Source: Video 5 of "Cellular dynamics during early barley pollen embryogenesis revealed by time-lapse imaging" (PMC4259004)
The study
The authors isolate immature barley pollen (cv. Igri), culture it under conditions that can support embryo formation, and follow individual grains by live-cell imaging to see how each responds.

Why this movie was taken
It is one of a set of movies, each documenting an individual grain's response to culture. The pollen is transgenic and carries GFP with an SV40 nuclear localization signal, so green marks nuclei. Left panel: GFP fluorescence (confocal); right panel: the simultaneously acquired DIC image of the same field. Before filming, anthers were kept in 0.4 M mannitol (1 day at 25°C, 1 day at 4°C), then isolated pollen was cultured for 1 day at 25°C in the dark; imaging began on transfer to KBP medium. Z-stacks of 9 images were taken every 3 min, for up to 15 days in the study; the interval between movie frames and this movie's total duration are not stated. No clock or scale bar is visible in the first and last frames.

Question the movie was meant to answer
What happens over time to the nucleus, the cell contents and the size of the grain in culture, and does the grain divide and, if so, how?

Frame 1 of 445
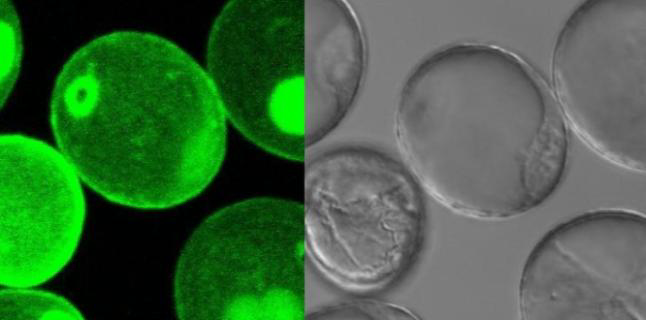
Each barley grain is a haploid cell inside a tough exine wall with a single pore. Normally a vacuolated microspore divides asymmetrically into a large vegetative and a small generative cell, then fills with starch as it becomes pollen. Mannitol starvation and cold can divert some grains toward embryogenesis, which in other work involves reorganised cytoplasm and renewed divisions. The NLS-GFP is imported into nuclei, so it reports nuclear position and number, and it spreads into the cytoplasm when a nuclear envelope opens or import fails. The movie asks which route this grain takes.

The central grain is still highly vacuolated: a smooth vacuole fills most of it, pressing the cytoplasm into a thin rim and one granular pocket against the wall. GFP is concentrated in that pocket, but diffusely, without the compact, intense nucleus visible in the neighbour beside it. The nucleus may be in mitosis with its envelope open, or simply poorly resolved here. The small ring opposite the pocket is probably the fluorescent rim of the pore, since barley microspore nuclei typically lie opposite it; a nucleus with a GFP-excluding nucleolus is the alternative. Neighbours differ: one has coarse, wrinkled contents and GFP throughout, perhaps because it is dying.

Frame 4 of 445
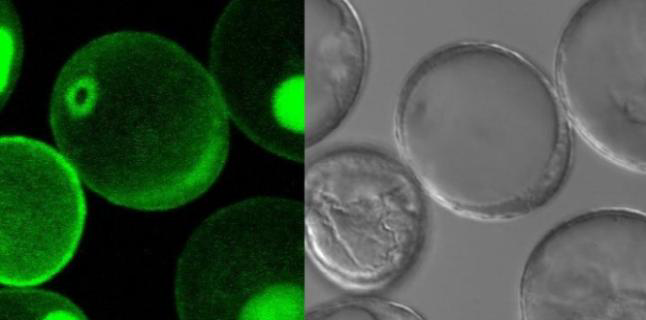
The central grain is redistributing its cytoplasm around the vacuole. The granular pocket starts as a thick cap pressed into the vacuole, then flattens step by step into a thin crescent that extends further along the wall, while the vacuole rounds up. The vacuole may be taking up water after the move to KBP medium, pushing the cytoplasm outward, or the cytoskeleton may be spreading the cytoplasm; a small change in focus or grain tilt could add to the effect. The wall bulges only slightly on that side.

NLS-GFP follows the crescent but stays diffuse, and no compact nucleus or pair of nuclei appears, so division is neither shown nor excluded. The ring stays fixed while the cytoplasm moves, which favours the pore over a nucleus. GFP dims in the grains generally, including the wrinkled neighbour, so bleaching or settings are likelier than a shared loss of reporter. The lower neighbour's two-lobed GFP mass becomes a single dome as its cytoplasmic strands rearrange, probably by nuclear movement or reshaping.

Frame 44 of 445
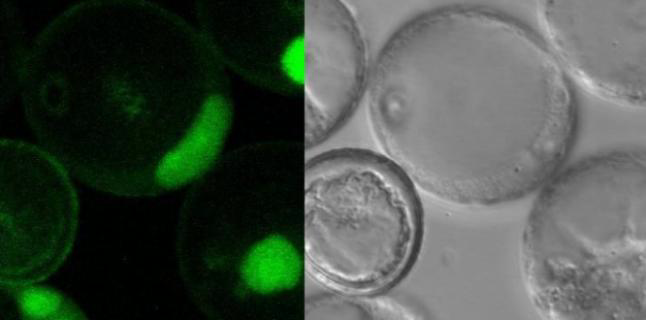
The central grain has restored nuclear import: NLS-GFP gathers from the diffuse crescent into one compact, sharply bounded nucleus while the surrounding cytoplasm darkens. This is rapid, mostly complete by about frame 17; the nucleus then slowly lengthens and brightens. Envelope re-formation after mitosis would do this, but so would recovery of import after starvation. No separation into daughters is visible, so a failed division or two overlapping nuclei remain possible. Its sausage shape probably comes from being squeezed between vacuole and wall.

The grain also swells steadily, its diameter rising by roughly a sixth, with the vacuole still filling it and the granular pocket merging into a broader cytoplasmic rim. Water uptake into the vacuole, with the wall yielding, is the likely driver. The wrinkled neighbour does not grow; its contents shrink from the wall and its GFP stays diffuse, strengthening the case that it is dying. The ring now coincides with a round wall structure in DIC, further supporting the pore.

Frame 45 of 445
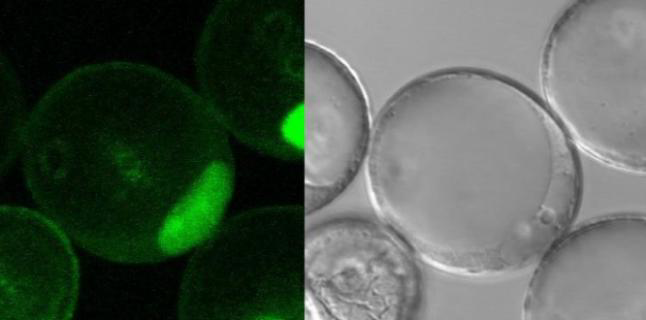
The central grain keeps one undivided nucleus, and its biology barely changes over this step. All grains shift together and the focal plane is deeper, so the lower neighbour's bright nucleus has mostly left the field rather than been lost, and the faint rise in GFP across the grain is not evidence of leakage.

The new plane shows how the cell is organised: a sharply outlined tonoplast encloses one large vacuole, leaving a thin cytoplasmic film around most of the wall and a thicker crescent that houses the nucleus. This refines my earlier reading of a broad rim, since the cytoplasm remains polarised around the nucleus.

Two small round bodies in DIC lie within the region occupied by the nucleus, one near a slightly brighter GFP spot. They may be nucleoli, which could fit two overlapping or fused nuclei but also a single nucleus; vesicles or lipid droplets are alternatives. No wall separates daughter cells.

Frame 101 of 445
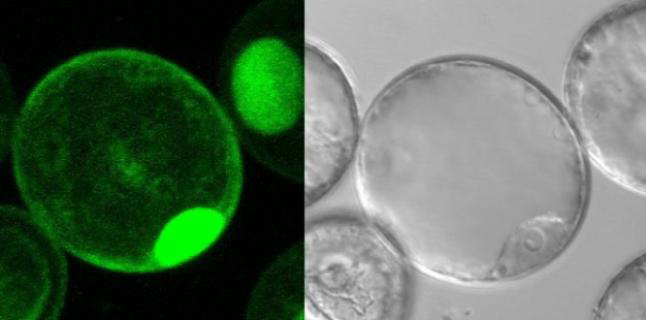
The central grain is raising its reporter level while its single nucleus rounds up and becomes mobile. The sausage-shaped nucleus widens into an oval by about frame 64 and brightens to saturation by frame 73. It then slides along the wall, flattens into a lens and returns by frame 101. The pore stays put, so the nucleus is moving inside the grain, probably carried by the cytoskeleton or cytoplasmic flow.

GFP also rises in the peripheral cytoplasm, so more synthesis is likelier than redistribution. The upper neighbour's nucleus dims late on and the wrinkled grain stays weak, arguing against a simple gain change.

The two round bodies travel with the nucleus, favouring nucleoli over droplets. One large ring-like body now dominates, through fusion or a different focal plane; its hollow centre may be a nucleolar cavity.

The grain widens by roughly another tenth as the thick crescent thins into a peripheral film and a pocket around the nucleus. Its large vacuole persists, and no division is visible.

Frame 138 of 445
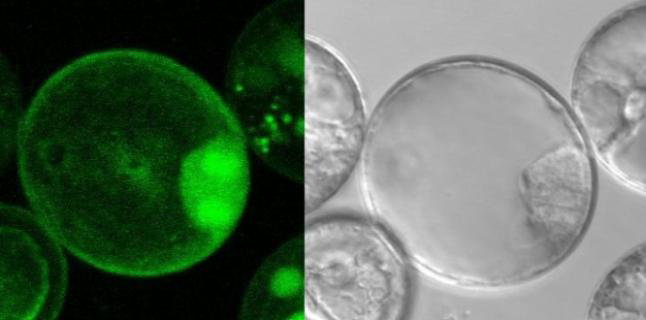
The central grain passes through mitosis and is caught near its end, with two daughter nuclei re-forming in a shared cytoplasmic pocket. Its nucleus stays whole through frame 136 and keeps sliding along the wall, with two nucleolus-like bodies visible at times, while granular cytoplasm gathers around it and bulges into the vacuole. At 137 no nucleus remains and NLS-GFP floods the pocket, showing that the envelope has opened; at 138 two bright masses show import resuming around separated chromosomes. The nucleolus-like bodies are gone, as expected in mitosis.

The masses lie side by side along the wall and look equal, which does not yet tell whether the daughters will share one fate. Faint lines cross the pocket between them in DIC, probably a phragmoplast or young cell plate. Here import resumes one frame after dispersal, whereas at the start GFP stayed diffuse for about ten frames, so slow recovery of import after starvation now explains the beginning better than an ordinary mitosis.

The grain barely grows. The upper neighbour loses its large nuclear signal and shows bright puncta by frame 115, possibly vacuolar or autophagic bodies in a stressed cell.

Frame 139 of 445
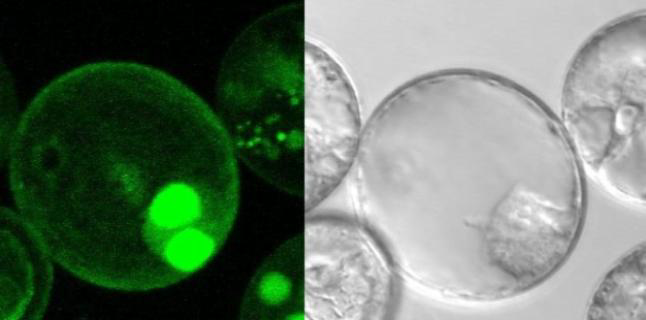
The central grain has completed nuclear division: both daughters have rebuilt import-competent envelopes. NLS-GFP, which flooded the pocket a frame ago, now fills two compact, sharply bounded nuclei to saturation, while the surrounding cytoplasm has dimmed sharply. The nuclei are similar in size, within about a tenth of each other in projected area, and saturation hides any difference in reporter. That leaves the type of division open: in Brassica pollen cultures even asymmetric divisions often give two similarly sized nuclei [PMC11843592], so equal nuclei do not show equal cells or commitment to an embryo.

The daughters stay close together, separated by a narrow GFP-poor gap where a cell plate could lie. The faint lines seen earlier are not clear in DIC now, so whether cytokinesis is complete remains open. The whole pocket has moved along the wall relative to the pore, and one nucleus sits deeper toward the vacuole while the other lies at the wall, so the cytoplasm remains mobile; grain tilt may contribute. All grains also shift together, suggesting a pause in recording, so this step cannot time the recovery. The grain has not grown, and its vacuole persists.

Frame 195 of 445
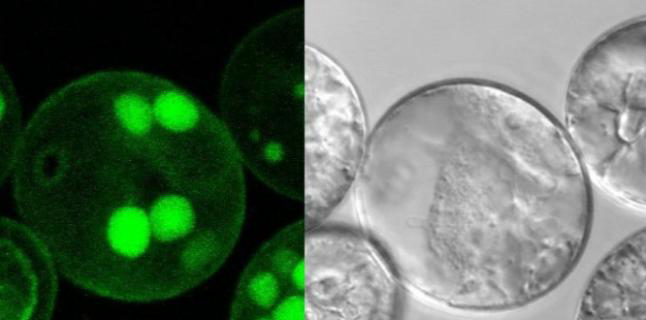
The first division proves asymmetric in fate. One nucleus soon dims, shrinks and stays against the wall, like a generative nucleus. Its sister stays bright and travels freely, like a vegetative nucleus. The generative-like nucleus is probably walled off with its own limited NLS-GFP supply, though lower reporter expression is possible.

The vegetative-like nucleus, with two nucleolus-like bodies, then divides twice, and both mitoses are caught. It stays whole through 167, disperses into a cloud at 168, and two equal nuclei re-form by 169. These swell until one opens at 191 and its sister a frame later, when the pocket holds GFP but no vegetative nucleus; four daughters refill by 193-194. The dim nucleus persists undivided as a fifth. Repeated, equal divisions led by the vegetative-like cell fit an embryogenic route, as in Brassica cultures where the generative-like cell contributes nothing further [PMC11843592].

The one-frame lag shows the sisters are nearly but not perfectly in step, probably because they still share cytoplasm. Granular cytoplasm now spreads across much of the former vacuole space while the grain does not enlarge, so its contents are being reorganised. Walls between the four nuclei are not resolved. The lower neighbour also becomes multinucleate.

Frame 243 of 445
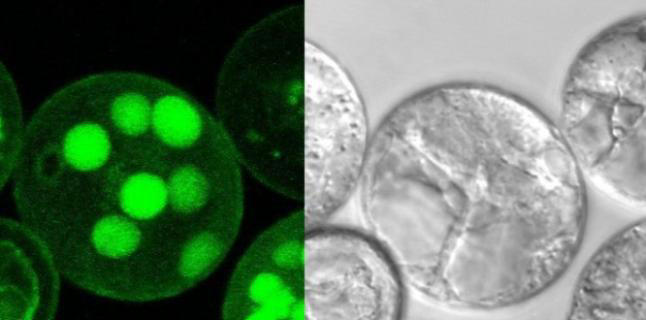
The vegetative lineage passes through a further, staggered round of divisions and begins to partition the grain. The lower pair wanders, meets by 211 and divides: one nucleus opens into an NLS-GFP haze at 213 while its partner stays intact, the partner follows by 215, and four daughters stand there by 218. Three of these open together at 236-237, and six smaller, import-competent nuclei replace them by 239-241. With the right-hand nucleus, the upper pair and the wall-side nucleus, ten are visible. The right-hand nucleus waits until 242 to disperse, and the upper pair only enlarges. The fluorescence at 243 shows seven nuclei again, almost exactly as at 235, while DIC continues from 242; it is a misplaced image, not fusion.

A straight partition appears between vacuolar compartments at 215, as the lower pair finishes dividing, then branches into a junction. The clouds of 236-237 lie on either side of it with a sharp boundary between them, as expected if a new wall separates the cytoplasms. Transvacuolar strands are the alternative, since the stressed upper neighbour shows similar branching.

The grain does not enlarge, so its existing volume is being subdivided. The dim nucleus stays undivided but brightens, so the generative label is less secure.

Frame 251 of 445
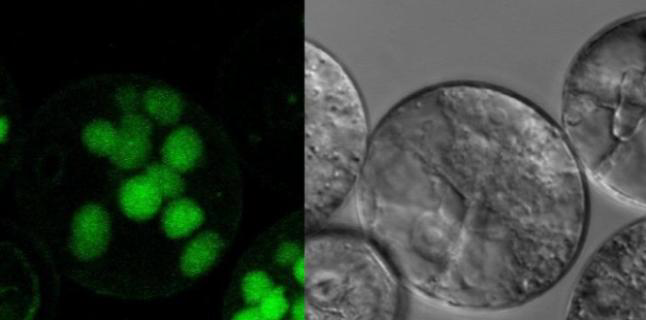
The last undivided vegetative nuclei now complete this round of divisions. The right-hand nucleus that was dispersing before the misplaced image has given a smaller, angular nucleus by 244. The two large upper nuclei, intact at 244, lose their outlines together at 245, and NLS-GFP spreads into a diffuse cloud that lasts through 246, as expected when envelopes open; import returns at 247, and smaller nuclei stand there by 248-249. The upper pair was therefore only delayed, by several frames, relative to its cousins. At least ten nuclei are visible at 251, but overlap hides others.

The cloud stays in the upper region while the lower nuclei keep their GFP, so divisions are synchronous locally but not across the grain. That confinement, together with the persisting straight partition, strengthens the case for real cell walls, although the two upper nuclei may have shared cytoplasm. The wall-side nucleus remains single throughout.

The daughters are smaller within an unchanged grain, consistent with cleavage without growth. The general dimming from 244 affects neighbours too and is probably a settings change. The seven-nucleus pattern that returns at 250 is the same misplaced fluorescence image as at 243, over a DIC image that stays in sequence.

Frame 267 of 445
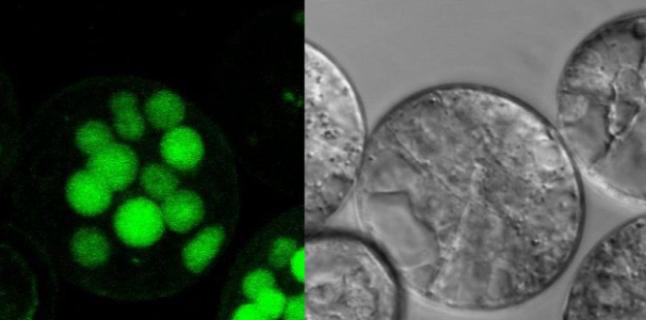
The grain is in an interphase-like stretch: its nuclei re-expand after the last divisions while cytoplasm replaces vacuole. Twelve nuclei now resolve, but no new mitotic cloud of NLS-GFP appears. The extra two probably came from overlap: one emerges around frame 256 as the oval lower nucleus gives rise to two, and another as the upper cluster spreads apart. A missed mitosis remains possible.

Several nuclei round up, enlarge and brighten, including a blurred one in the upper cluster that sharpens, consistent with renewed import and growth before another division. Others stay small and dim; general brightening cannot explain that difference, so nuclei may differ in cell-cycle stage or reporter supply. The wall-side nucleus stays single.

One separated nucleus, with a nucleolus visible in DIC, moves through the vacuolar region beside strands, so not all nuclei are confined by walls. Granular cytoplasm advances there, leaving an angular vacuole remnant at the wall. The straight partition persists and the grain does not enlarge.

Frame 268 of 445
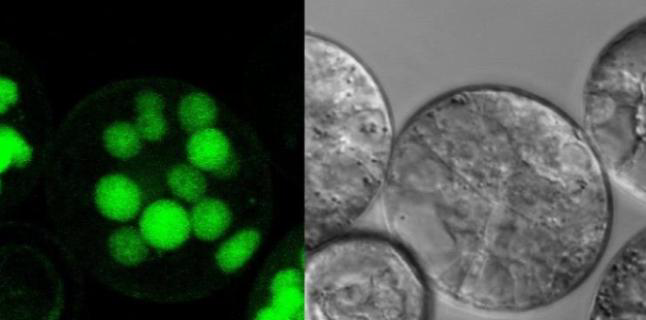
One nucleus in the grain has probably entered mitosis. The large, well-filled nucleus beside the brightest left-hand one loses its compact NLS-GFP, leaving a faint haze between its neighbours, as expected when the envelope opens and the reporter spreads into surrounding cytoplasm. Its large size fits a nucleus that had grown before division. The other nuclei keep their arrangement and sharp outlines, so this would be a solitary division, and the haze's limited spread suggests a walled compartment.

No chromosomes or daughter nuclei are visible, however. All the grains shift together, as after a pause in recording, so movement out of the imaged depth remains possible, and the interval cannot be timed.

A dim nucleus-like body now shows behind the bright right-hand nucleus, so my count of twelve was probably low. The straight partition and its branch persist, supporting cell walls, while the vacuole remnant looks rounder, though focus may contribute. The grain does not enlarge.

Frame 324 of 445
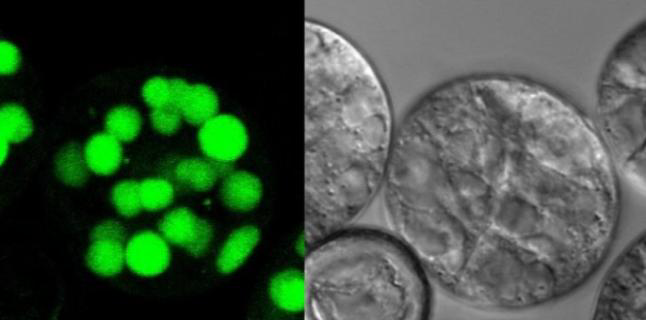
The grain is packing more cells into nearly the same volume, and several mitoses are caught. The earlier haze gives way to an extra nucleus beside the upper-left one by 271, favouring mitosis there over loss of focus. At 274 two large nuclei, on the left and in the lower centre, open together, and four daughters refill by 276. After that, nuclei divide singly: the large right-hand one disperses at 303 with daughters by 305, the left one at 313 with a pair by 315, and the large central one at 319-320 with small nuclei by 321. The large upper-left nucleus is probably also replaced by smaller ones between 306 and 309. Each nucleus swells and brightens for many frames, then spends only one to three with its envelope open. About eighteen nuclei now resolve, although overlap hides others.

A refractile partition meets the older straight one at a sharp junction from 277, just after the double division. DIC now shows angular, nucleus-bearing compartments, so cell walls are much likelier than transvacuolar strands. Cytoplasm and nuclei occupy most of the former vacuole remnant.

The grain widens by only a few per cent, so cleavage still outpaces growth and the exine remains closed. The elongated wall-side nucleus stays single, setting it firmly apart from the dividing lineage.

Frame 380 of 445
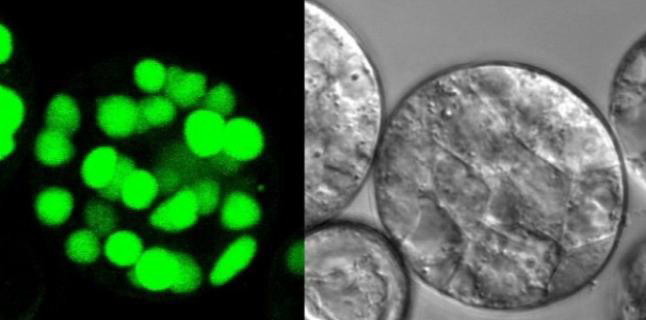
The grain keeps cleaving, nucleus by nucleus, and now also begins to expand. About 24 nuclei resolve, up from about 18, and at least seven nuclei divide. The large lower one opens at 335 and gives a pair by 338; the largest nucleus near the upper right wall opens at 337 and gives a pair by 339, which regrows until both are large and saturated. The large upper-left nucleus is replaced by two dim, ragged ones at 354, the lower-left one disperses at 356-357, and the right-hand one at 358-359. Another upper nucleus opens at 371-372 with daughters by 373, and a lower central one at 375-377 with daughters by 378. A fresh central haze at 380 suggests the next has entered division. Each cloud is confined to one place while its neighbours stay sharply bounded, so the divisions are asynchronous and the cytoplasms probably separate.

The grain's diameter rises by about 7%, mostly after 343, while the wrinkled neighbour does not grow. Cell expansion now probably stretches the still-closed exine.

DIC now outlines a smooth, lens-shaped compartment around the wall-side nucleus, supporting a separate, non-dividing generative-like cell. Its nucleus is bright, however, so a persistently limited reporter supply no longer fits.

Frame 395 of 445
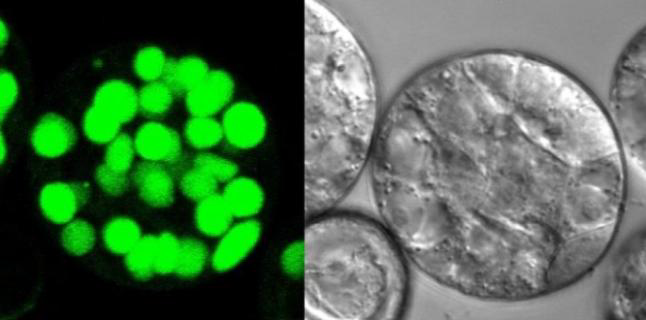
Three nuclei in the vegetative lineage complete or pass through mitosis, and their timing shows how independent they are. The earlier central NLS-GFP haze resolves by frame 383 into small, dim, irregular nuclei, which supports that division. Already at 382, one of the paired large upper-right nuclei opens into a cloud while its neighbour, equally large, stays intact. Import-competent daughters replace it by 384-385, then brighten and smooth. The large lower nucleus stays bright through 387, disperses at 388, stays hazy through 389-390, and compact daughters fill its place by 391-393. Envelope opening is therefore brief compared with the long regrowth, and even adjacent nuclei keep separate clocks.

Other nuclei only move. An angular central nucleus slides to lie beside the right-hand one, probably stopping at the wall between them, while two left-hand nuclei come to overlap. Walls seem to separate cells without fixing nuclei inside them.

About 27 nuclei now resolve, but the grain barely widens, so expansion has slowed while cleavage continues. The wall-side nucleus remains single in its lens-shaped cell.

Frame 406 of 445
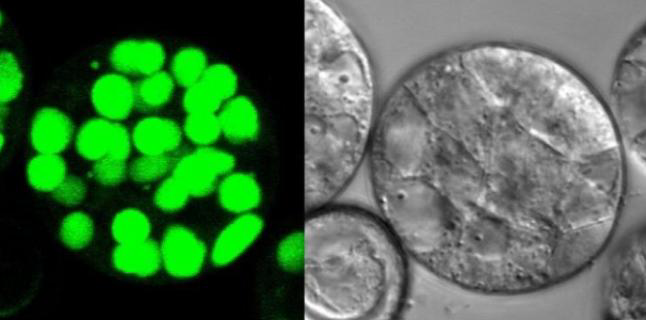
The large right-hand nucleus of the upper group, probably the partner that stayed intact when its neighbour divided, now goes through mitosis. It is intact at frame 397, and by 398 NLS-GFP has spread into a broad haze as the envelope opens, lasting through 399. From 400 to 401 import refills a smaller, irregular body, which then sharpens; its daughters probably overlap, so two are not clearly resolved. The upper-left neighbouring grain does the same over 397–401, so it is probably dividing too.

Elsewhere, import dominates. The small lower nuclei from the earlier division swell and brighten, and the topmost nucleus becomes a close pair by 402 without a visible cloud, so a brief mitosis or simple overlap is possible. One dim central nucleus stays weak.

Nuclei still move within their cells: a lower-left one jumps up toward a partition by 406, leaving a smooth, probably vacuolar space in that angular cell. The grain barely widens, and the wall-side nucleus remains undivided, so cleavage still outpaces expansion.

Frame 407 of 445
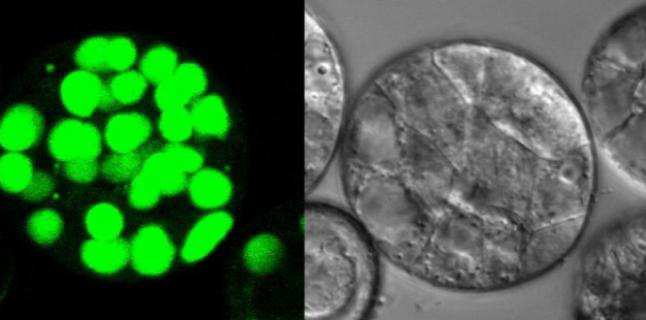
The grain is holding its multicellular state over this step: no nucleus opens into an NLS-GFP haze and no new daughter pair forms, so all resolvable nuclei appear to be between divisions. Bright and dim nuclei keep nearly the same arrangement. The three dimmest central and left-hand nuclei stay weak, so they have not visibly caught up in reporter. Two left-central nuclei overlap a little more and the one beside them looks more angular, probably small movements inside their cells or a slight tilt.

All the grains shift together and the DIC focus changes, so clearer structures need not be new. This plane shows straight partitions running inward from the upper wall and meeting others at junctions, supporting real cell walls. A ring-like body near the right-hand nucleus could be its nucleolus, although a vesicle is possible. The elongated wall-side nucleus stays single, and the grain does not enlarge.

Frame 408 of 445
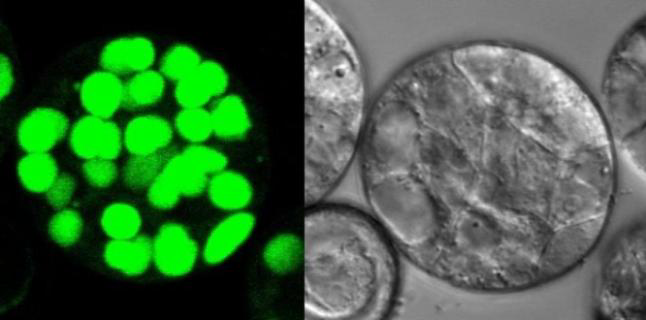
The grain is resting between divisions over this step. Its diameter is unchanged, no nucleus disperses its NLS-GFP, and every bright nucleus keeps its place relative to its neighbours, so cell number has not visibly risen. All the grains shift together again, with another change of focus.

The small differences show how crowded the nuclei are. The left-central mass now has a deep notch, the upper-left nucleus shows a dimmer shoulder, and one upper-right nucleus separates from the cluster. These are probably overlapping nuclei moving slightly or seen at a new tilt, which means my counts run low. The dim central nucleus stays broad and poorly bounded, so early mitosis there is possible but not shown.

In DIC, a smooth, sharply outlined oval fills much of a lower-left cell, probably a remaining vacuole, so cells differ in how far cytoplasm has replaced it. The ring near the right-hand nucleus is no longer visible, leaving its identity open. The wall-side nucleus remains single.

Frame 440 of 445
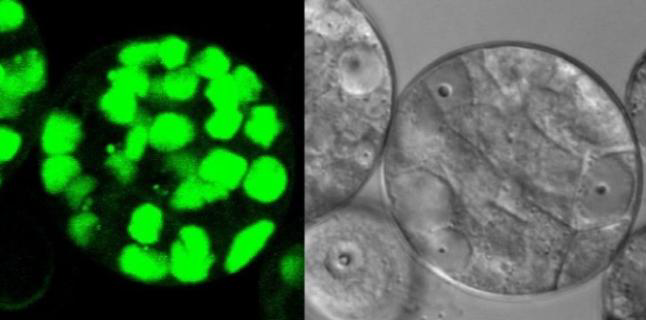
The grain resumes nucleus-by-nucleus cleavage. The large, round upper-left nucleus stays intact through frame 413, lengthens at 414-415, and opens at 416, when its NLS-GFP begins to flood the surrounding area; the haze lasts to about 420. By 422-424 an irregular, import-competent body occupies part of that area with a weaker patch nearby, probably re-forming daughters, and bright nuclei fill the area by 440. Adjacent nuclei stay intact, so the clocks remain independent.

The notched left-central mass resolves by 435 into a large nucleus moving upward and a slender one left behind. With no cloud there, this is probably two overlapping nuclei separating rather than a division. Late in the interval many nuclei that were round become angular, including a well-isolated lower one by 438. Crowding against walls could shape them, but a change in cell condition is possible.

The DIC plane at 440 shows nucleolus-like dots inside smooth round bodies, one matching the right-hand nucleus, supporting the nucleolus reading of its earlier ring. A similar dot appears in the lower-left body by 429, so the vacuole label there is less secure; it may be a nucleus.

Partitions still divide the grain, which barely enlarges, and the wall-side nucleus stays single.

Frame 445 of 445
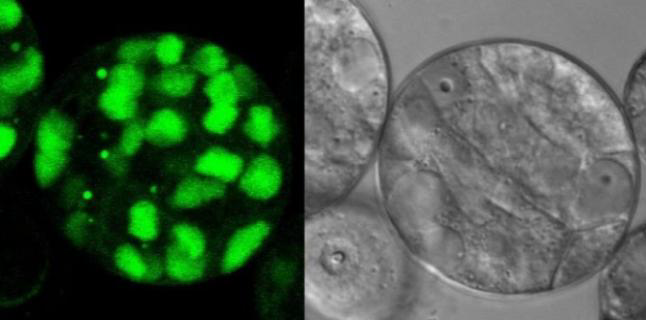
The grain ends the movie as a walled, multicellular structure inside its still-closed exine. No nucleus disperses its NLS-GFP into a new mitotic cloud, so this is a lull between divisions. The two left-hand nuclei move from end-to-end contact to form one notched, elongated mass along the outer wall, probably by overlapping rather than fusing.

Nuclear GFP falls mostly after frame 442, and both the upper-left and lower-right neighbours fall with it, without GFP spreading into the cytoplasm. Bleaching, settings or imaging depth are therefore likelier causes than failed import. Many nuclei stay angular rather than round, and several small round bodies stay bright or brighten as the nuclei dim. These bodies may be vesicles holding GFP or autofluorescent material; micronuclei are less likely. Angular nuclei and bright bodies could also be early signs of stress, which the movie is too short to test.

Partitions and nucleolus-bearing cells persist, the wall-side nucleus remains single, and the grain hardly enlarges. Overall, asynchronous divisions of the vegetative-like lineage have built this embryogenic structure inside a grain whose diameter rose by about half, most of it before the first division, so later cell number came mainly from cleavage.

